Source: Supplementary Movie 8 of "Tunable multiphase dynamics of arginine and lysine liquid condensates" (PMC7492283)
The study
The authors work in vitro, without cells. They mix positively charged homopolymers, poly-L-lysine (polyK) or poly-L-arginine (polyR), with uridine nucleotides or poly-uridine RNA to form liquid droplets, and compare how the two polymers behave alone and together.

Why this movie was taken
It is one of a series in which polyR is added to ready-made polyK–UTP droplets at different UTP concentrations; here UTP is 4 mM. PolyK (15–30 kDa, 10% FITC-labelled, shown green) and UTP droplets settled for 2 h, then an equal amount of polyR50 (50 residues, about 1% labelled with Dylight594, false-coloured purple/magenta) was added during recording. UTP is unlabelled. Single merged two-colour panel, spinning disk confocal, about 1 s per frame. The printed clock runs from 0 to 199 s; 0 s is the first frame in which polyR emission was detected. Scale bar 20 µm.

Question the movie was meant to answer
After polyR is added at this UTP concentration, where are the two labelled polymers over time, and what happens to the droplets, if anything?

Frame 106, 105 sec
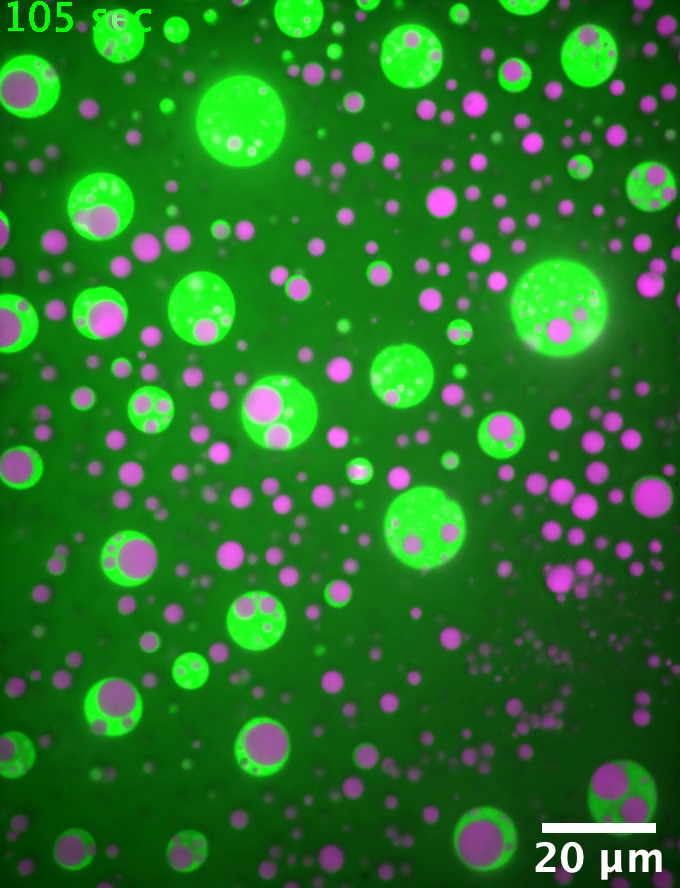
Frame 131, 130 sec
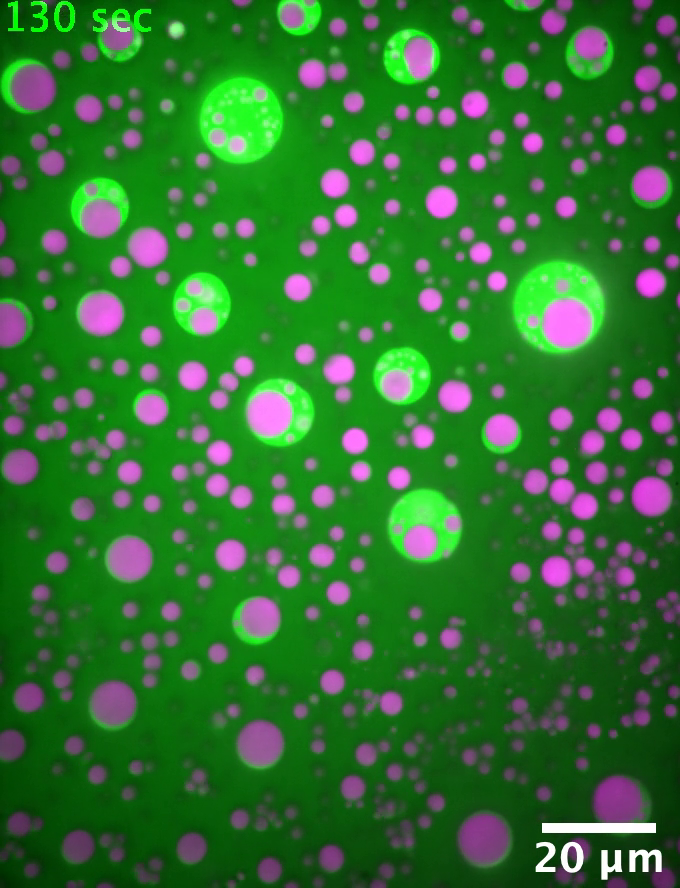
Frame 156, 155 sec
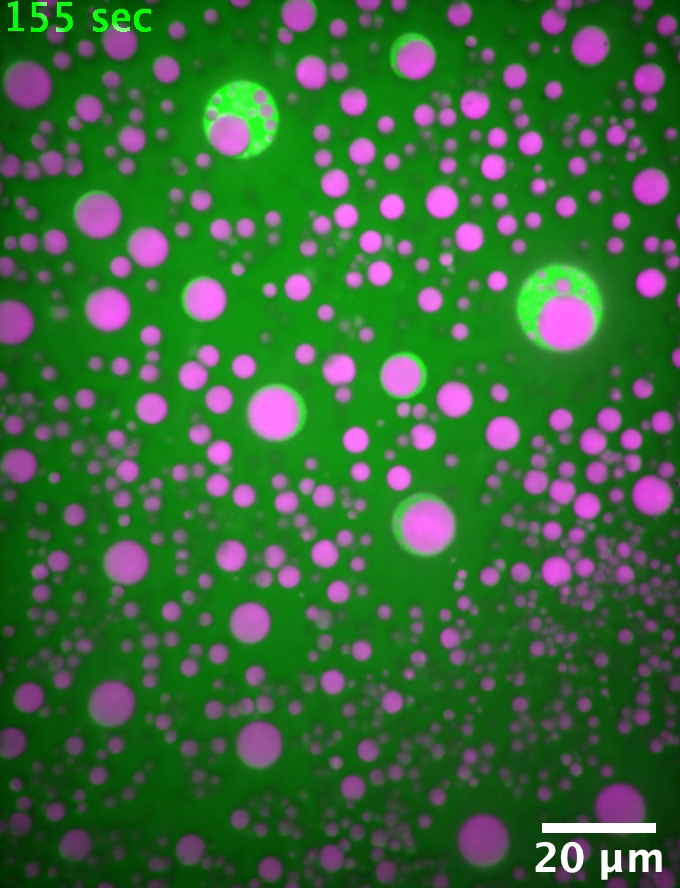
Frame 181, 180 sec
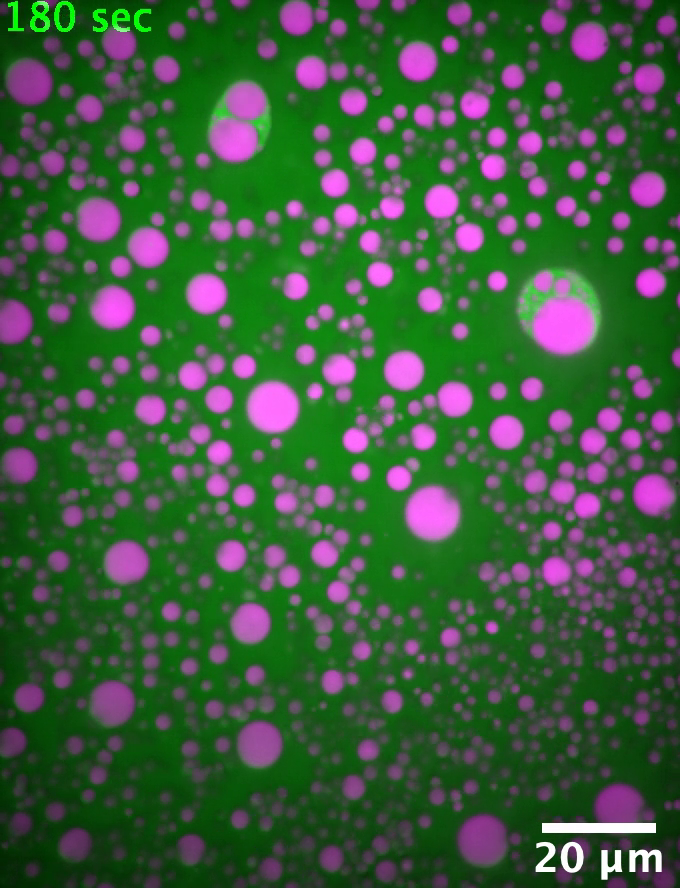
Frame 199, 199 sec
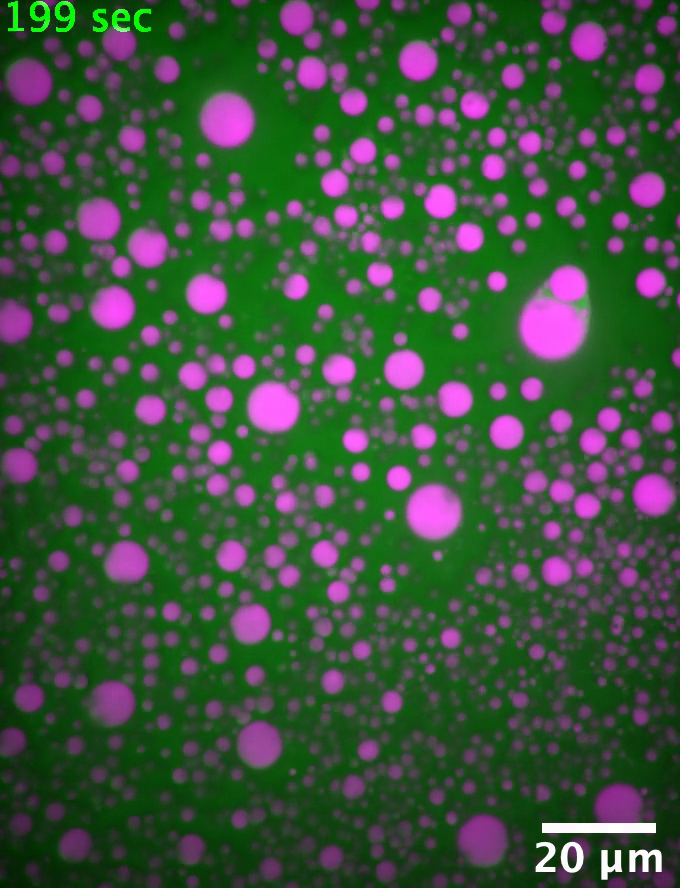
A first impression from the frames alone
The last polyK changes from host to capillary meniscus, stretching the droplet before its polyR bodies fuse. Seen: the upper remnant is nearly round at 175 s and is an oval of two polyR bodies with polyK between and beside them by 180 s. The bodies join at about 186-187 s and form one sphere by 189 s. The larger remnant ends with polyK only in the cleft between two polyR bodies. Inference: once polyK volume is too small to enclose both bodies, polyR's own shape sets the outline, and polyK acts as both a bridge and a barrier to contact. Shape therefore follows phase-volume ratio, and wetting may also shift as polyK is depleted.

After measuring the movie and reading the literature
Two growing inner drops stretch their shrinking host
In two dissolving lysine-polymer droplets of this movie, the host became oval as two arginine-polymer drops inside it grew too large to fit end to end, lysine polymer was left mainly in the gaps beside them, and each host rounded up again when an inner pair merged.

What could not be tested comes first: contact angles, three-dimensional shape and equilibrium shapes at constant tensions are out of reach in one display-scaled optical section, so the wetting part stays open.

When arginine polymer is added to lysine-polymer droplets, arginine-rich bodies form inside while the lysine phase dissolves. In 2 of 2 named late droplets the host then stretches. The upper one has an aspect ratio of 1.04-1.06 until about frame 173, 1.56 at frame 186, and 1.08 at frame 189 after its two bodies merge. The right one is slightly oval by frame 185, round at 187 when a body fuses, and oval again to 1.44 at the last frame as another body grows. Overlap at different heights is ruled out in the upper droplet: merged radius predicted 4.71 µm, measured 4.72-4.82.

The likely cause is packing, by inference. In this movie outlines stay near 1.02-1.05 while the radii of the two largest bodies sum to less than the host's radius, and reach 1.39-1.53 well above it. The stretched frames come from only two droplets, and part of the rule is geometric necessity. It is not an exact threshold: the right droplet stretches somewhat early, with more than two bodies inside. At 3 mM UTP, 3 of 3 droplets inspected, picked for high scores, show the oval, yet the pooled relation there is weak and the droplets are irregular from the start. At 1.5 mM the 4 frames past the limit do not show it; 15 mM is not testable.

The reader's idea that shape follows phase-volume ratio is too simple. At about 28% lysine area, a droplet with one dominant body is round and one with two large bodies has an aspect ratio near 1.3.

Wetting is mixed. No lysine film down to about 0.3 µm is seen on the outer side of the two large bodies; one small body is bare in part and the other looks coated. One-sided caps in the paper's long-time images favour partial wetting. Lysine as a barrier is ordinary film drainage by inference: bodies wait about 10 s here, but also inside abundant lysine phase.

The paper's text passages, Figs 4-6 and Supplementary Figs 5 and 7 report inversion, release and core fusion, not this stage. The nearest opened work models how outer volume controls engulfment of one core; near-identical coacervates show partial wetting when a protein is added. This is a real but modest new case of known capillarity.

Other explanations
1. Overlap at different heights: rejected for the upper remnant (fusion, radii agree). Not tested this way for the right remnant's last pair, which has not fused by the end.
2. Polymer fusion as the cause of stretching: rejected in the upper remnant; AR rises for about 9 s before the bodies join and falls on joining.
3. Pinning to glass or crowding: about 5-10% in the main movie; wells were Pluronic-treated and the remnant rounds within 1-2 s of fusion. In Movie 7 polyK droplets are irregular from frame 1, so it contributes there.
4. Changing tensions drive the shape: about 25% as a contribution. PolyK green falls toward background (192 vs 122 at f170, 149 vs 108 at f186), confounded by bleaching, blur and display scaling.
5. Continuous polyK skin: below about 0.3 µm not excluded for any body, and likely for the upper small body; about 50%. The elongation would be the same geometry.

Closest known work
Nearest opened: PMC6189964 (passages), a dewetting model for double emulsions. Same: at fixed tensions, outer-phase volume sets how far the core is engulfed. Differs: one core, no shrinking host, no two-core bridge.

PMC12232295 (passages): UTP/poly-lysine/R10 coacervates go from nested to partly wetted when alpha-synuclein coats the interface. Differs: driven by an added protein, not by loss of shell volume.

PMC7492283 (source, opened): Fig. 4e-g, core fusion inside a shell.

PMC8503876 (abstract only): packed inner drops keep a double emulsion deformed, in simulated flow. PMC12716314 (abstract only): pH and fatty acids change coacervate wetting. PMC7970878: the reading tool returned an unrelated text, not used.

Left as new: the two-core oval and its reversal in dissolving polyK-polyR droplets, in 2 droplets here and 3 inspected in Movie 7.

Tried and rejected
Phase-volume ratio as sole control: rejected, same polyK share with different shapes. An exact threshold at r1+r2 = Req: not held up; the right remnant stretches a little early and Movie 7 is scattered. Overlap in height (upper remnant): rejected. Fusion as the cause of stretching: wrong order. Meniscus as a specific barrier: bodies also wait inside plentiful polyK. Bare polyR on all four bodies: not held up, the upper small body looks coated. First hand-placed film controls failed, replaced by 45 automatic ones and a blur simulation. Movie 6 as support: fails. Duplicate-movie check: Movie 7 and the main movie differ.

